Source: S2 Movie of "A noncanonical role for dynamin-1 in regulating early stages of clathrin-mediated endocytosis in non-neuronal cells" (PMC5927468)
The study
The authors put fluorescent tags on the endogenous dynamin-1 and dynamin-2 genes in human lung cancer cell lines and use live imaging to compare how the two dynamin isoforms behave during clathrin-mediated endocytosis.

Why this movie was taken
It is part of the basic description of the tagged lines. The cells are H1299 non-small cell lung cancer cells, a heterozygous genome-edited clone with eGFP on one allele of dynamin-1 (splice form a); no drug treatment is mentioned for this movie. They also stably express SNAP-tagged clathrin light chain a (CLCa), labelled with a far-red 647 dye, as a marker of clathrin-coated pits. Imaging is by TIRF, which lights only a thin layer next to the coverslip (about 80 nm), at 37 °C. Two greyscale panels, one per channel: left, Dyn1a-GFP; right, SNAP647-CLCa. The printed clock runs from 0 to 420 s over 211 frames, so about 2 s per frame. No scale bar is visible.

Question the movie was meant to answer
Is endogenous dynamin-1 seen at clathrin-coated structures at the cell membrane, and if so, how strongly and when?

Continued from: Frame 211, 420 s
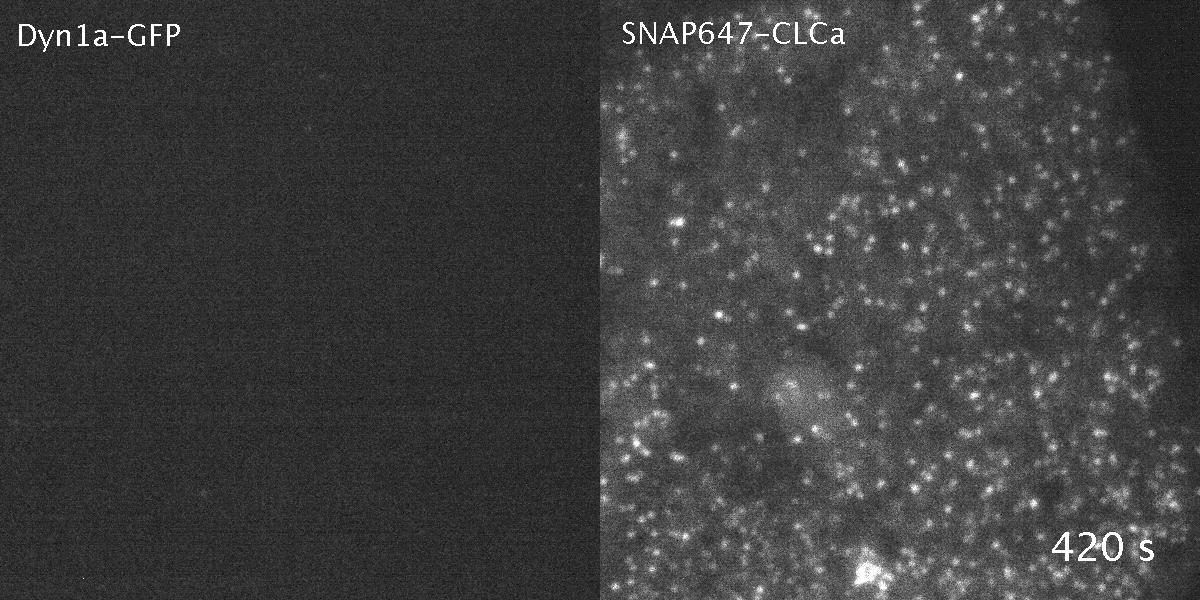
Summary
The cell takes in receptors through clathrin-coated pits. From other work, triskelia build a coat that bends inward, dynamin helps cut the neck, and the free vesicle is uncoated. Throughout the 420 s, SNAP647-CLCa puncta form, persist and disappear across the adherent membrane, with about 250-290 detectable at any time and no overall collapse. Some sites look like single maturing pits: one punctum above the hazy patch strengthens from about 286 s, stays in place and is almost gone by 326 s, and another brightens to 240 s and is lost by 248 s. Others last longer, as does one beside the patch from about 144 to 224 s. Such losses fit scission and uncoating, but coat collapse or departure from the TIRF layer would look similar. Other clathrin flares, shifts or scatters within seconds, as at 48-62 s and 174-180 s, probably because endosomal carriers pass close to the coverslip. At 406-420 s, clathrin gathers into a large irregular mass. Dyn1a-GFP stays near background throughout, apart from faint spots, mostly fixed and most numerous in the first minute.

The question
The movie gives a mainly negative answer: tagged dynamin-1 is not convincingly seen at clathrin structures. When about 1,450 complete, stationary CLCa events are aligned to their loss, mean Dyn1a-GFP shows no rise beforehand. The same alignment in the study's dynamin-2 movie of H1299 cells shows dynamin-2 climbing to a peak about 4 s before clathrin loss, and in its A549 movie Dyn1a-GFP itself peaks about 6 s before, so the approach can detect recruitment. Only about 5% of brief or weak Dyn1a spots lie on CLCa, against 3.5% expected by chance; for dynamin-2 it is about 62% against 3%. One bright Dyn1a spot at 118 s is followed by a CLCa flare at the same place at 120-122 s, a possible but single match. Recruitment is therefore very weak, rare or absent here, and no timing can be given. The movie cannot exclude a few molecules per pit, untagged dynamin-1 from the other allele, or bursts shorter than 2 s. The dynamin-2 movie shows another cell, so dynamin-2's dominance in this one remains an inference.

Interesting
1. The hazy clathrin patch never disappears, but its haze thins to about half by 290 s and partly returns by 420 s, and its puncta fall from about ten to two to four. It could be internal clathrin-rich membrane drifting away from the coverslip. Moderate confidence; test with endosome and trans-Golgi markers and varied TIRF depth.

2. Clathrin returns to particular places. One site at the patch's lower edge loses its punctum at 370-374 s and regains one from 384 s, and the bottom of the imaged area fills with irregular clathrin repeatedly, most extensively at about 180-240 s and again at 420 s. These could be hot spots for pit formation, lattices that release pits, or meeting places for endosomes. Low to moderate confidence; test with AP2, which marks plasma-membrane coats, an endosome marker, and nocodazole to remove microtubules.

3. Two upper Dyn1a-GFP spots and a low one sit at fixed sites from 0 s while clathrin turns over. The upper two dim to less than half, as bleaching would do, whereas the low one goes dark at about 236-242 s and recovers. All three drift slightly together, so they belong to the sample and not the camera. They could be non-endocytic, perhaps adhesion-bound, dynamin-1 or fluorescent material on the coverslip. Low confidence; test with untagged cells and an adhesion marker.

